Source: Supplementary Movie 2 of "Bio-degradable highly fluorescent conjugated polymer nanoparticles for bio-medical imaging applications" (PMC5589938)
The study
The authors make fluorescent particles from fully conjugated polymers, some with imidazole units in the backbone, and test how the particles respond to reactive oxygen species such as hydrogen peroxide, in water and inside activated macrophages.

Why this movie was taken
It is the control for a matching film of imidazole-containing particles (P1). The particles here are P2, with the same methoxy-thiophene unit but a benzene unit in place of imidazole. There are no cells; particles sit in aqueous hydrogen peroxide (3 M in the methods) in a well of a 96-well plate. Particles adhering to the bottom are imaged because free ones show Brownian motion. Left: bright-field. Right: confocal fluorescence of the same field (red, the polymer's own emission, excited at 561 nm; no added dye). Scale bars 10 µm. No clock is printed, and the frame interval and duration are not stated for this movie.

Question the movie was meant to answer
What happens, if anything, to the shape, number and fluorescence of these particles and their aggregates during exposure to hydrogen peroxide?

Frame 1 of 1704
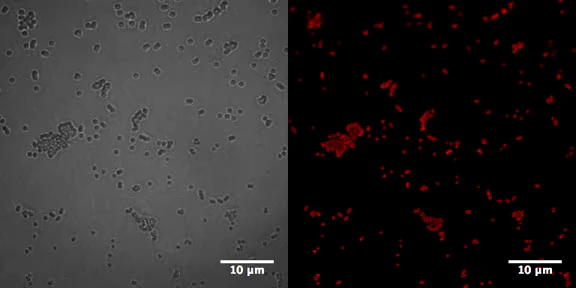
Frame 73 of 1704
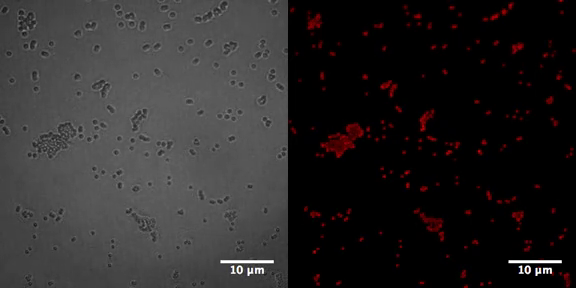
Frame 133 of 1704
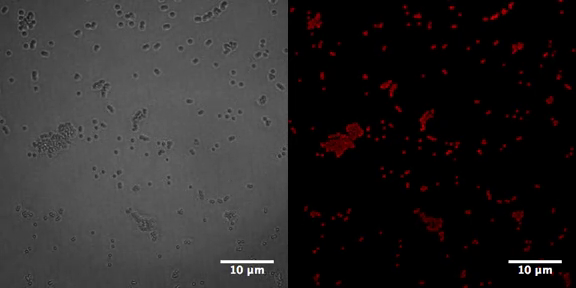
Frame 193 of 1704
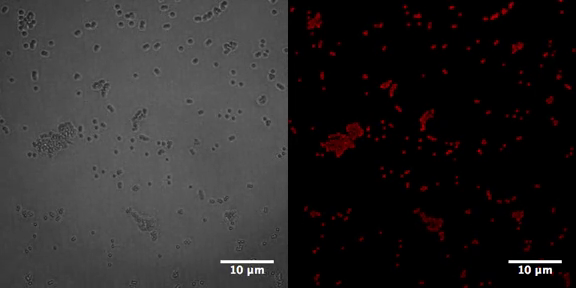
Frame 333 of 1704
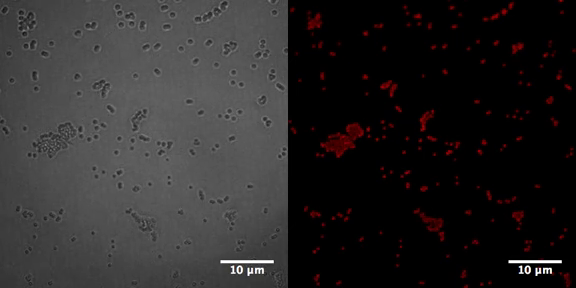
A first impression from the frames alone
P2 loses 40 to 45% of its emission while particles keep their number and width. Seen: in matched good focus, the particles are clearly dimmer by frame 1677, yet the frame 1 objects remain, with widths unchanged within about 5% (notes). Inference: a dark shell deep enough to cause this loss should narrow the emitting bodies by about 15%, so damage is probably scattered through each particle. A few damaged segments could also quench their neighbours, because excitons migrate along and between packed conjugated chains. Fluorescence can therefore fall without disassembly, so the control is chemically or photochemically changed although its form is stable. For a ROS probe, dimming and break-up are separate readouts.

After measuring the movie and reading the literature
Peroxide-resistant control particles stay whole but fade
In this one film, control plastic particles that the paper calls stable in hydrogen peroxide keep their number and approximate shape, but all 121 objects measured lose part of their glow, typically 40 to 45%; light-driven bleaching is the likeliest cause but was not tested.

What cannot be tested comes first. There is one P2 film, with no P2 in water, no unilluminated field and no lifetime or absorption. The fade can be measured; its cause cannot.

P2 is the benzene-containing control that should survive peroxide while the imidazole polymer P1 falls apart. In form it does. All 121 of 121 early objects still have a counterpart at the end, and with a threshold scaled to the dimming the emitting area is unchanged, 6836 to 6883 pixels. Median width of isolated emitters is 1.006 of the start (26 emitters), though only 15 of 26 individually stay within 5%. On the P1 film the signal falls to essentially zero by frame 881, so break-up would have shown.

The glow does not hold. Under autofocus jumps, which the supplement admits, lies a decelerating decline. At matched sharpness 121 of 121 objects are dimmer, median 0.55; at best focus 0.58; regression on sharpness gives 43% loss. The first reader's 40-45% is right as a typical value, with individual objects at 0.37-0.77. Small, middle and large objects fade alike. Some spread is focus: objects far from the field centre keep slightly less (rho -0.26), and within-stretch declines include focus drift.

The mechanism offered exceeds the pixels. A dark shell was rejected because it should narrow each body by 15%. On a 436 nm sphere (Supplementary Table 1) at the observed blur the narrowing is only 1.8%. The measured interval, 0.994-1.023, sits just above that, mildly favouring the reader, but focus alone shifts median width by several percent. Where the damage lies, and whether trapped excitons matter, is inference.

The paper calls P2 intact and stable and does not mention the fade. Its Fig. 2e shows P2 rising in a cuvette at 0.3 M peroxide, opposite in sign to the film, which adds a scanned 561 nm laser and tenfold more peroxide. The plotted confocal curve covers P1 only.

Laser bleaching, with or without peroxide, is most probable (about 70%). Steady bright-field level argues against falling laser power only if that image uses the same laser; a detector change is not excluded. Photo-oxidation of thiophene polymer nanoparticles under green light and dimming by few quenchers are known. What remains is a modest caution: this control film shows intact form, not constant emission, so fluorescence loss alone should not be read as break-up.

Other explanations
1) Dark oxidation by 3 M peroxide (about 15%): for, tenfold more peroxide than Fig. 2e; against, cuvette rise at 0.3 M. Size independence is weak evidence, since peroxide may enter freely. 2) Laser or detector decline (about 10%): for, a similar fraction is lost everywhere; against, bright-field mean stays at 0.968-1.032 of start, but this counts only if the transmitted image uses the same laser, which is usual and not stated, and it says nothing about the fluorescence detector. 3) Residual focus change as the whole cause (under 5%): matched-sharpness, best-focus and regression estimates all give 42-45%; but focus does contribute to the spread, given the radial trend (rho -0.26) and within-stretch declines. 4) Dark shell or surface erosion, as a location of damage: not securely excluded. Simulated on a 0.436 µm sphere with the observed blur, a shell giving this loss narrows the fitted width by only 1.8% (3.7% at 0.6 µm, 13.6% at 1 µm). The measured CI, 0.994-1.023, formally lies above 0.982, which favours the reader, but median width moves between 0.96 and 1.02 across sharp windows through focus alone, so the test cannot carry the claim. The expected 15% narrowing holds only without blur.

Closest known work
PMC13716019 (passages opened; nearest): P3HT thin films and aqueous nanoparticles are irreversibly photo-oxidised under light including 523 nm, with loss of conjugation, nanoparticles most. Same: light-driven damage of a thiophene polymer in water. Different: other polymer, no per-particle emission and width in added peroxide. PMC11284749 (passages opened): PFBT particle fluorescence falls only to about 96% under stronger light and fully recovers, attributed to hole polarons; smaller and reversible. It lists Gupta et al. 2022, 'Complex Photobleaching Behavior of Semiconducting Polymer Dots' (not opened). PMC6193038 (passages opened): one hole polaron quenches 10-40% of a particle's emission, so the amplified-quenching idea is known. PMC5589938 (source, read in full): same movie, form only. What is left as new: one quantified case, that this P2 control film loses 40-45% of emission with form kept.

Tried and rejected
First fit selected no emitters; redone. Rejected as the main cause: focus jumps, drift, a display threshold, particle loss, size-dependent fading. A fixed threshold made the emitting area seem to shrink by 25%; a threshold scaled to the fade removes this. My earlier statement that all but one sharp stretch slopes down at 1.4-7.6% holds for sharpness of at least 29 (18 of 19); one stretch just below (28.5) falls 14%, probably focus. Only 26 of 94 isolated candidates pass the strict fit cut (67 and 74 at looser cuts, same result). Duration is the supplement's nominal 60 min; no rates per minute given. Every third frame was decoded.

